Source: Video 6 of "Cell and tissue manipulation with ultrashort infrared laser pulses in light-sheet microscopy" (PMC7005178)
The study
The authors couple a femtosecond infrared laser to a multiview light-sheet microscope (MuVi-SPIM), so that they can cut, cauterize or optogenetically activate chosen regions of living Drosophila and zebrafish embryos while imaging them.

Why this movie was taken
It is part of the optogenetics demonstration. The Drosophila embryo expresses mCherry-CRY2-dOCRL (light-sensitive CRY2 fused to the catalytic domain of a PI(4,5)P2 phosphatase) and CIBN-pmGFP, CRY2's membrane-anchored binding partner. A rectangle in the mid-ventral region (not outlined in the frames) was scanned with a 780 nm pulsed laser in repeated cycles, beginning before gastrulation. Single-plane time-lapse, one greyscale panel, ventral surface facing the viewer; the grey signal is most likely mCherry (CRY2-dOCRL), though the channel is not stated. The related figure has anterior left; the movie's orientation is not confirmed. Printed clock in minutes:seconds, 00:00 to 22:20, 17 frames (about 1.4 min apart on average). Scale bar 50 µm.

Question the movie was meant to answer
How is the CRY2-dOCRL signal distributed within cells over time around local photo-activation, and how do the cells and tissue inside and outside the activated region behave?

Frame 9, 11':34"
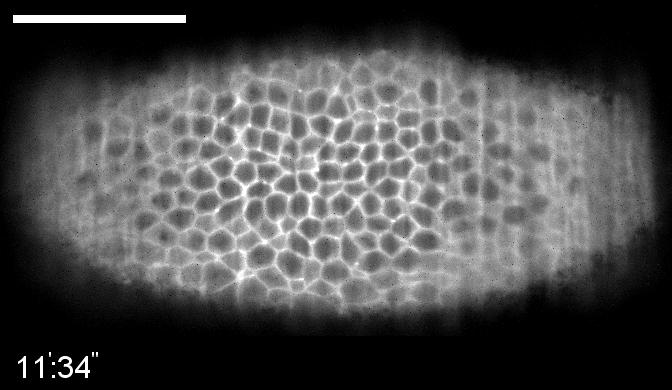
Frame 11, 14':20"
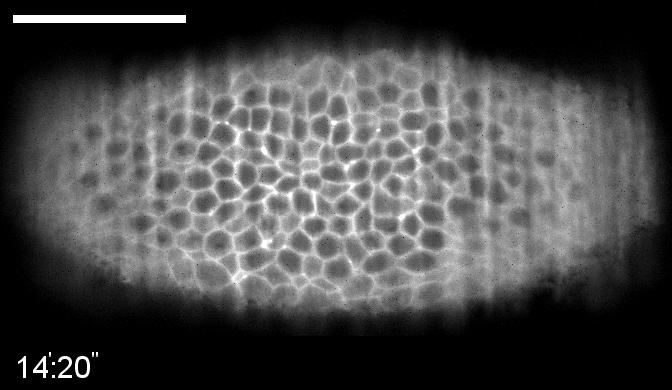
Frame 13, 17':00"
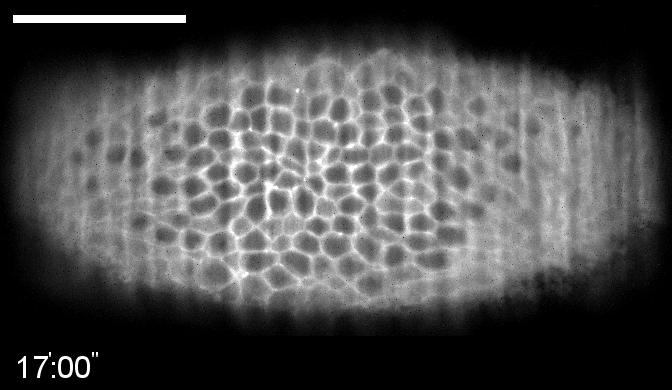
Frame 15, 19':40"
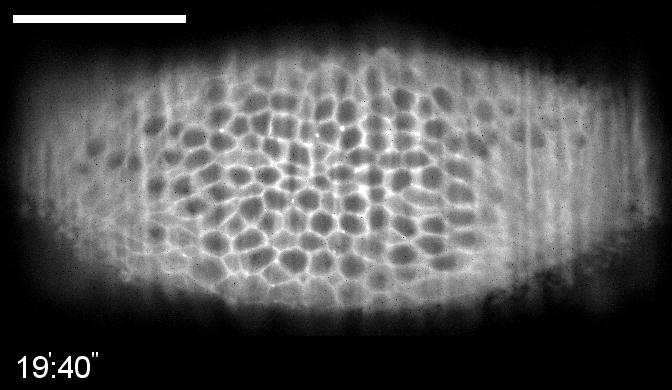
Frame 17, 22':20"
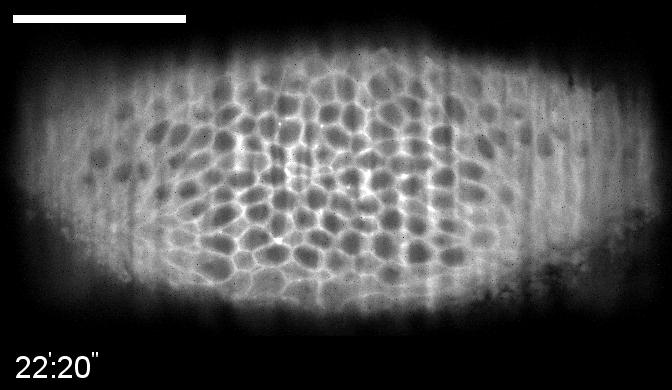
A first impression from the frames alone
A strip of thin, axially drawn-out, pale cells extends into the patch in line with the nucleus-poor zone behind it. Seen: at 17:00 to 19:40 some outlined cells between larger dark-centred neighbours are very narrow across the midline, long along the body axis and pale inside, as if their nuclei lay out of plane. Known: normally constricting mesoderm cells narrow more across the midline than along it, and their nuclei move basally. Inference: the incipient furrow may extend a few cells into tissue with membrane-bound phosphatase, through residual contractility, or the cells may be passively drawn out. Either would make the mechanical boundary different from the optical one.

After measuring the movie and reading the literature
Light-silenced cells stretched lengthwise between two furrows
In one embryo a few thin, pale cell outlines appear near the rear midline of the light-treated patch, but most such outlines lie elsewhere in the patch, which lengthens along the body as already described for this kind of experiment.

The tests that would decide the cause could not be run: no myosin or force signal, no z-stack of the strip, no dead-enzyme control, one embryo. What follows is shape and motion in one optical plane.

Ventral cells prevented from contracting, with contracting tissue in front and behind, are expected to be drawn out along the body. Cell outlines with length-to-width above 1.4 rise from 4/98 before gastrulation (frame 3) to 21/65 (frame 16). Relative to the centre, the anterior part of the patch moves away in 8 of 8 late intervals and the posterior part in 7 of 8. The patch lengthens about 17% and narrows about 10% over frames 10-16, while narrowing was absent in frames 1-8.

The first reader's thin pale cells are visible: 8 of 18 outlines in that strip over frames 13-16. But they are 8 of 33 thin, pale outlines in the patch, so three quarters lie elsewhere, and the strip already held 2 in frame 3. A third of same-size boxes are as elongated, and elongation of the posterior-midline zone is distinguishable from zero only in frames 16-17. The strip is narrower and paler than most boxes, yet narrow cells are pale across the patch, and stripes cross the strip. Nuclear depth is untested.

Several measurements fit simple stretching poorly. The posterior end lengthens little late (+0.02 to +0.04) and mainly narrows, with local area loss, though as much off the midline. Stretch stops posteriorly in the last interval. Neighbour spacing shows no trend. In Movie 8, the same experiment, activated cells go from transverse to roughly round, least in the anterior third. Residual constriction therefore remains possible.

In the source paper, Fig. 5c shows outlines fanning toward both furrow tips, but the text passages read mention only failed constriction and failed apico-basal elongation. Fig. 6 and Supplementary Figure 1 do not bear on it.

The nearest known result used the same tool: strongly activated cells elongated along the a-p axis, suggesting stretching by neighbours, while some weakly activated cells kept contracting. A reanalysis described constriction chains penetrating or wrapping around the inhibited zone. Both of the reader's alternatives are in print.

Verdict: real outlines, over-localised; patch stretching is the favoured account, the cause of the strip cannot be told from this movie, and little is left as new.

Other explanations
(1) Residual active constriction or a constriction chain entering the patch: about 20%. FOR: posterior midline narrows (eyy -0.13) more than posterior-upper (-0.07); local area loss; strip profiles smaller (median 437 vs 552 px); chains published at lower light dose. AGAINST: area loss is as large off the midline at y=230 (-0.13); 25/33 thin-and-pale profiles lie elsewhere. Needed and missing: myosin, apical-plane areas.
(2) Nuclei out of plane or cells cut obliquely near the patch edge: about 30% as a contributor (overlaps the others). FOR: nuclei outside the patch lie deeper in late sagittal views; paleness excess after width correction, 8% of boxes as high. AGAINST: a similar excess in frames 9-12 (10% of boxes). Needed and missing: z-stack of the strip.
(3) Artefact as the whole cause: about 10%. FOR: bright vertical stripes cross the strip at x~405-430 in frames 13-17 and may lighten or split profiles; merging cannot be excluded. AGAINST: thin pale outlines are visible by eye; no duplicate frames, clipping constant at about 0.6% of pixels; column-background-corrected flow still shows narrowing.

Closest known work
Nearest: PMC4683098 (Guglielmi 2015; opened, passages read, figures not seen). Same CRY2-OCRL/CIBN tool and tissue. At 3 mW activated cells "failed to constrict and elongated along the embryo a-p axis, suggesting that pulling forces by non-activated neighboring cells caused them to stretch"; at 1.5 mW some activated cells kept contracting; with about 25 cells lit, two furrows form on either side. Same: axial elongation and its proposed cause. Differs: whole-embryo light-sheet, 780 nm. Left as new: at most the uneven posterior-midline narrowing, one embryo, cause untested.
PMC8284804 (constriction chains, 2021; passages opened): chains of constricted cells penetrate or wrap around the inhibited zone depending on dose; strongly inhibited cells stretch when pulled. Covers the reader's active alternative.
PMC7005178 (source; opened).
PMC8896829, PMC9187723: search openings only, not opened.

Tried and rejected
Strip as a distinct local structure: not supported (8/33 thin-and-pale profiles inside it; 33% of boxes at least as elongated). Elongation always strongest at both ends (my earlier wording): withdrawn; the centre reaches 9/24 in frame 15 and strain is as high in the centre as anteriorly. Movie 8 cells 'elongating axially at both ends': withdrawn; they mostly go from transverse to round, least in the anterior third. Elongated cells being paler once width is removed: rejected (-0.015 vs +0.006). Neighbour-spacing ratio: no trend (1.05 to 1.03); it goes against lengthening, but its fixed window loses cells (87 to 62). Movie 7 as a repeat: rejected, same embryo. Tracking of single strip cells: not achieved.

